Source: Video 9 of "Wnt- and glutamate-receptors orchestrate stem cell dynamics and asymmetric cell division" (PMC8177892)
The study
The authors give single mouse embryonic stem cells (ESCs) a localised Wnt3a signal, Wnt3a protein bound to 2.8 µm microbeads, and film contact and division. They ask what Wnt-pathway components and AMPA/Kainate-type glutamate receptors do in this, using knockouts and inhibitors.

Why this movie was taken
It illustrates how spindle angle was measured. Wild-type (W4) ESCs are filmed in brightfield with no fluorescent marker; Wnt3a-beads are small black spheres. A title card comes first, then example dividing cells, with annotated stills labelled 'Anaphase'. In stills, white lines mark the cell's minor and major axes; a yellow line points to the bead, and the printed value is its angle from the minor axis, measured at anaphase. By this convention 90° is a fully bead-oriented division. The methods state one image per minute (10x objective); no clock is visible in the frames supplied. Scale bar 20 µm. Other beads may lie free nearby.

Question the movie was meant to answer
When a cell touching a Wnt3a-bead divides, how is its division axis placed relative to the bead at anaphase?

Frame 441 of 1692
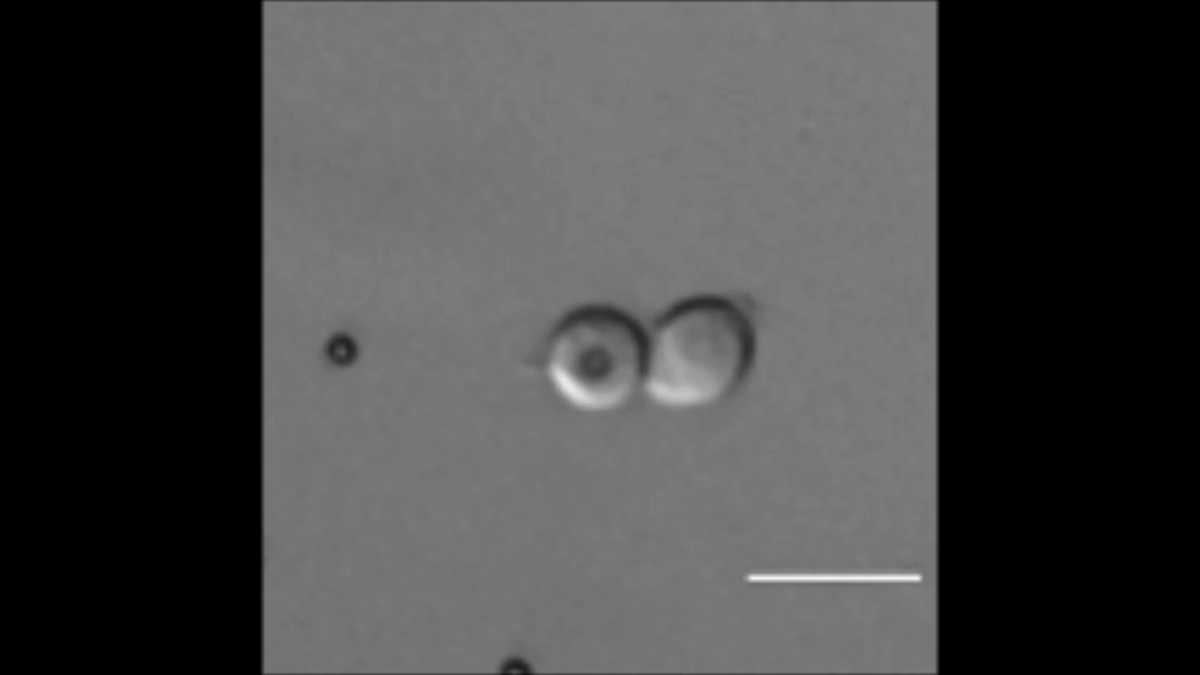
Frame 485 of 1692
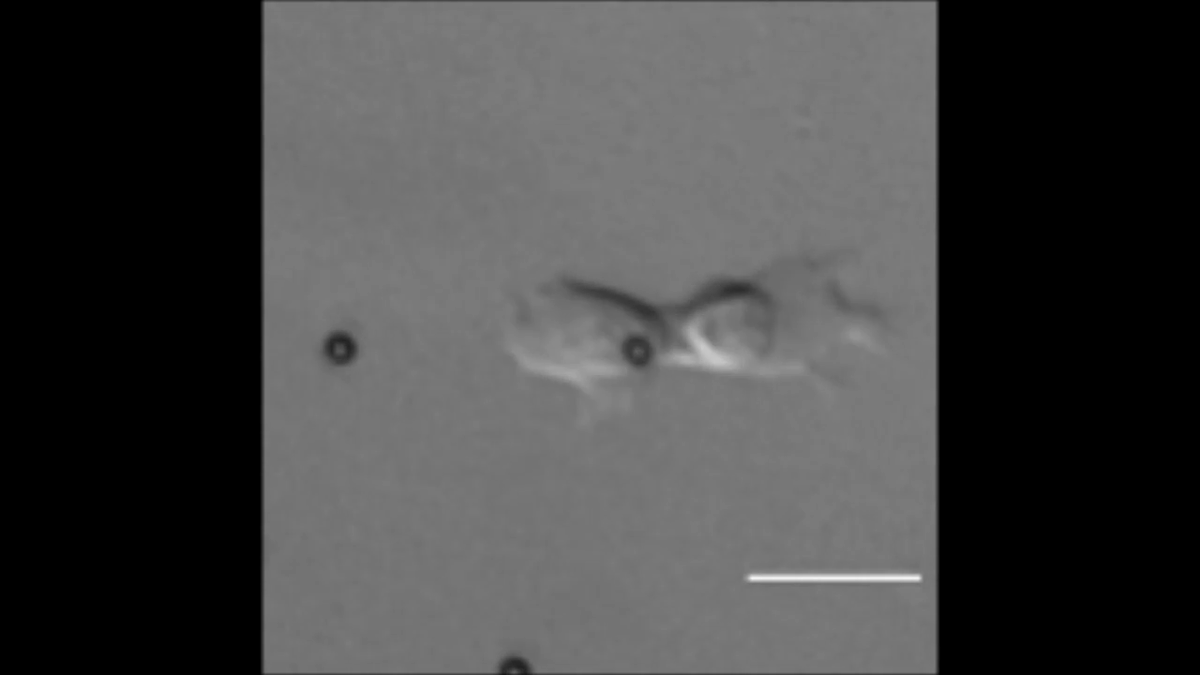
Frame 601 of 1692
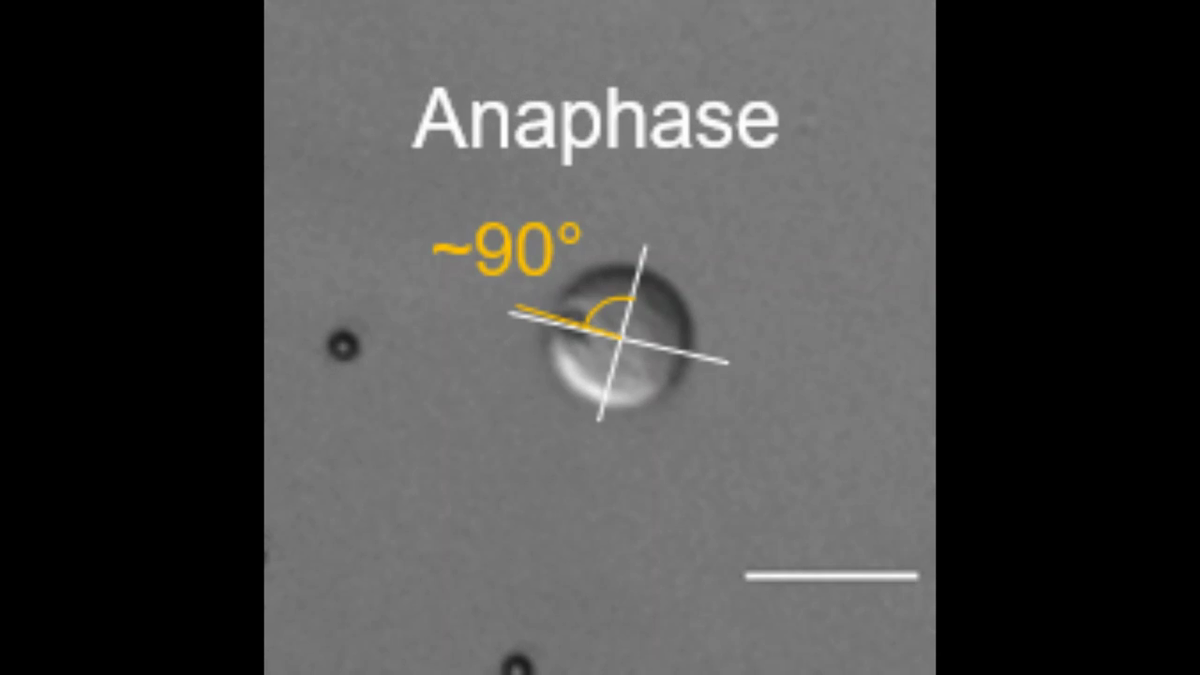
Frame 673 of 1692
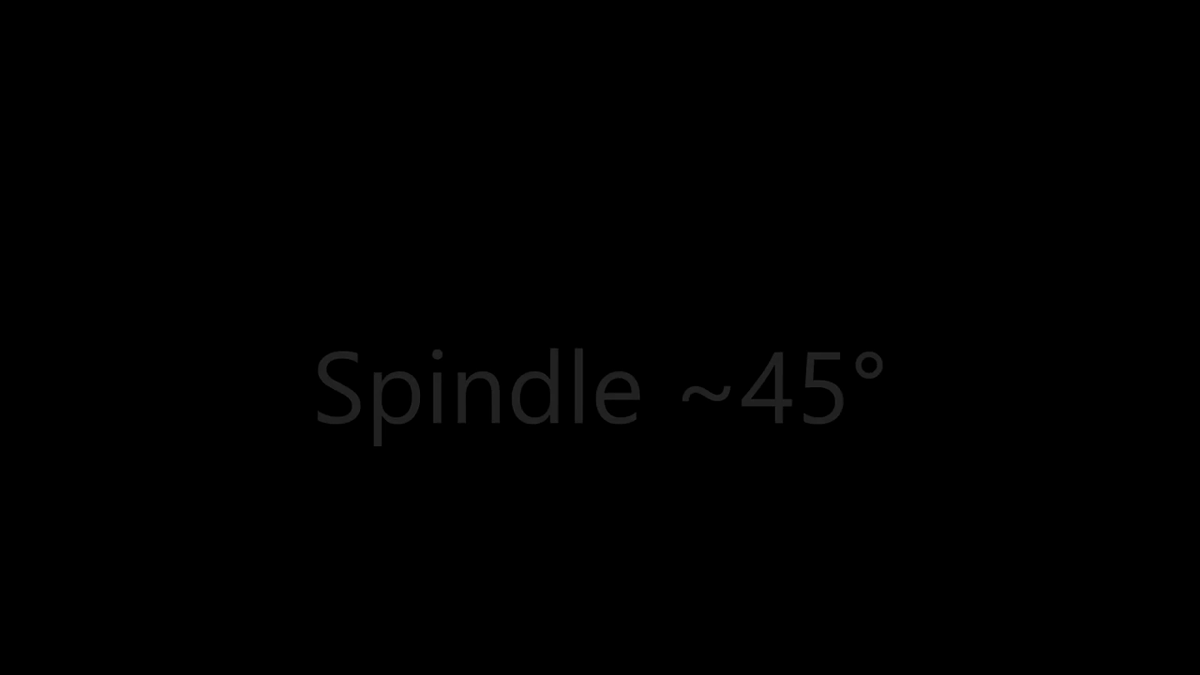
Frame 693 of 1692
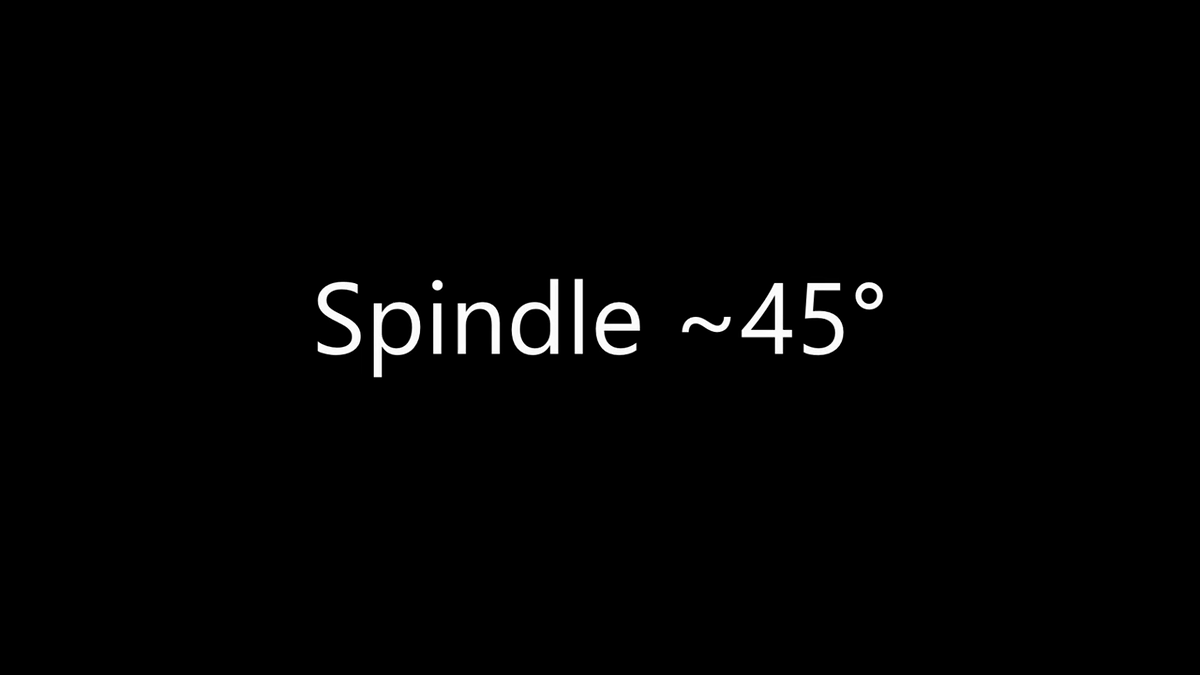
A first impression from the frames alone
The dividing cell elongates mostly away from the Wnt3a-bead, while the bead-side end stays nearly in place. Seen in frames: between the last round image (stills 516 and 1513) and the daughter pair (425 and 1468), the bead-side outer edge shifts by less than about 1 µm against free beads, while the bead-free end moves out by about 6 µm, by eye. Cells one and three both do this. Cell two, which has no fixed reference in view, looks closer to symmetric. The notes describe symmetric separation and miss this. Inference: the bead-side half may be held to the dish. In cells one and three that end also lies on the side of the process that released last, so residual adhesion competes with a local bead effect. Established: retraction fibres and residual integrin adhesions can hold mitotic cells in place.

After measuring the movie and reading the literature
Dividing cells stretch to one side
Of four single stem cells dividing next to a signal bead, two clearly stretched out on the side away from it, one was too close to call and one stretched towards it, so these few cells do not show that the bead holds its side of the cell in place.

The tests that would settle the cause (inactive beads, an adhesion label, many tracked divisions) cannot be run on this material. What follows is a description of four cells.

The reader noticed that in two of three dividing stem cells the end near the Wnt3a-bead hardly moves while the far end pushes out about 6 µm. I tracked both ends in every distinct image against beads lying on the dish.

In cell 1 the far end moves 3.0 µm in the first elongated image and 6.0 µm by the next, then stays. The bead-side edge retreats 1.3 µm and then returns. In cell 3 the early stretch is about 4.4 µm on the far side and 1.5 µm on the bead side; the pair then drifts towards the far side. Comparing only first and last images mixes the two. Cell 2 has no fixed reference: it looks even just after furrowing, but later images, or a baseline of the last round image alone, lean away from the bead. Frame jitter of up to 1.2 µm leaves that undecided.

So the effect is clear in 2 of 3 cells in this movie. Figure 8A adds a fourth, bead-oriented division with a dish bead at the panel edge. There the bead-side end moves out by over a third of a cell diameter in three minutes and the far end draws in slightly (by eye). That is the reverse. The total is 2 away, 1 uncertain, 1 towards.

Does the bead hold its side? The reversal speaks against it. In cell 1 the bead slides about 3 µm towards the furrow, and in cell 3 it moves outward with its daughter, so beads are not fixed points, though a cell half could still be held beneath one. In cell 3 the bead sits at right angles to the axis when anaphase starts, so neither pole is then the bead pole.

Leftover attachment on one side is a plausible ordinary cause, but untested. In cells 1 and 3 the quiet side is where the last process let go. In cell 2 and Figure 8A the last visible process lay off the axis, nearer the pole that was not the quieter one, which counts mildly against. Drift adds to cell 3.

The source paper measures angles only, in the text read and in Figures 8, 10 and 11. Unequal adhesion of the two halves in anaphase is known from HeLa cells; adhesion of mitotic cells to Wnt3a surfaces is known too. A bead effect is not supported, and a small one is not excluded.

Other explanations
1) Wnt3a-bead side held to the dish. For: cells 1 and 3, perhaps cell 2. Against: Fig 8A reverses it in a bead-oriented division; beads move in the dish frame. No inactive-bead test. About 15%.
2) Rolling or drift of a weakly attached round cell. For: late drift in cell 3; bead changes position on cell 1; cell 2 moves in metaphase (unregistered). Against: in cell 1 the shift is over within 2-3 images and then stable. About 25% as the main cause; contributes in cell 3.
3) Unequal polar cortex tension. Not testable in brightfield. About 15%.
4) Measurement artefact (jitter, shading, threshold). Excluded as sole cause in cell 1 (0.7 against 6 µm). Cell 3's bead-side pole is good to about 0.6 µm. Cannot be excluded for the split in cell 2. About 5% overall.
Rivals 2 and 3, like residual adhesion, are versions of the bead-independent reading, so the figures overlap.

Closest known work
Nearest: PMC4949487 (opened): HeLa cells on high fibronectin have unequal focal adhesions on the two sides of the furrow in anaphase, and the shorter daughter has the larger adhesions. Same: one-sided attachment during division. Differs: labelled adhesions, vertical shape, no bead, no lateral pole tracking.
PMC12660846 (opened): Wnt3a-beads on HeLa; mitotic cells adhere to a Wnt3a surface; adhesion competes with bead force for spindle tilt. Differs: no lagging bead-side pole in passages read.
PMC4910015 (opened): retracting edges set the division axis. Differs: orientation, not pole displacement.
PMC10104879, PMC7521479 (abstracts only): mitotic integrin adhesion; adhesion cues for the axis.
PMC8177892: source paper (opened).
Left as new: only the lateral pole displacement in the dish frame in a few lone ESCs, a small descriptive addition.

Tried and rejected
First segmentation had wrong seeds and returned the whole field; discarded. A simple intensity threshold lost part of cell 3 in many frames; replaced by gradient plus Laplacian with a convex hull. The second segmentation stopped with an error on cell 3; its results for cells 1 and 2 were kept. At threshold 8, drifting debris enlarges cell 2 in some frames (898, probably 928). Stills 516 and 1513 were not used as baseline; the time series was used instead. Searches found no direct report of one-sided anaphase elongation; a check added no closer paper.

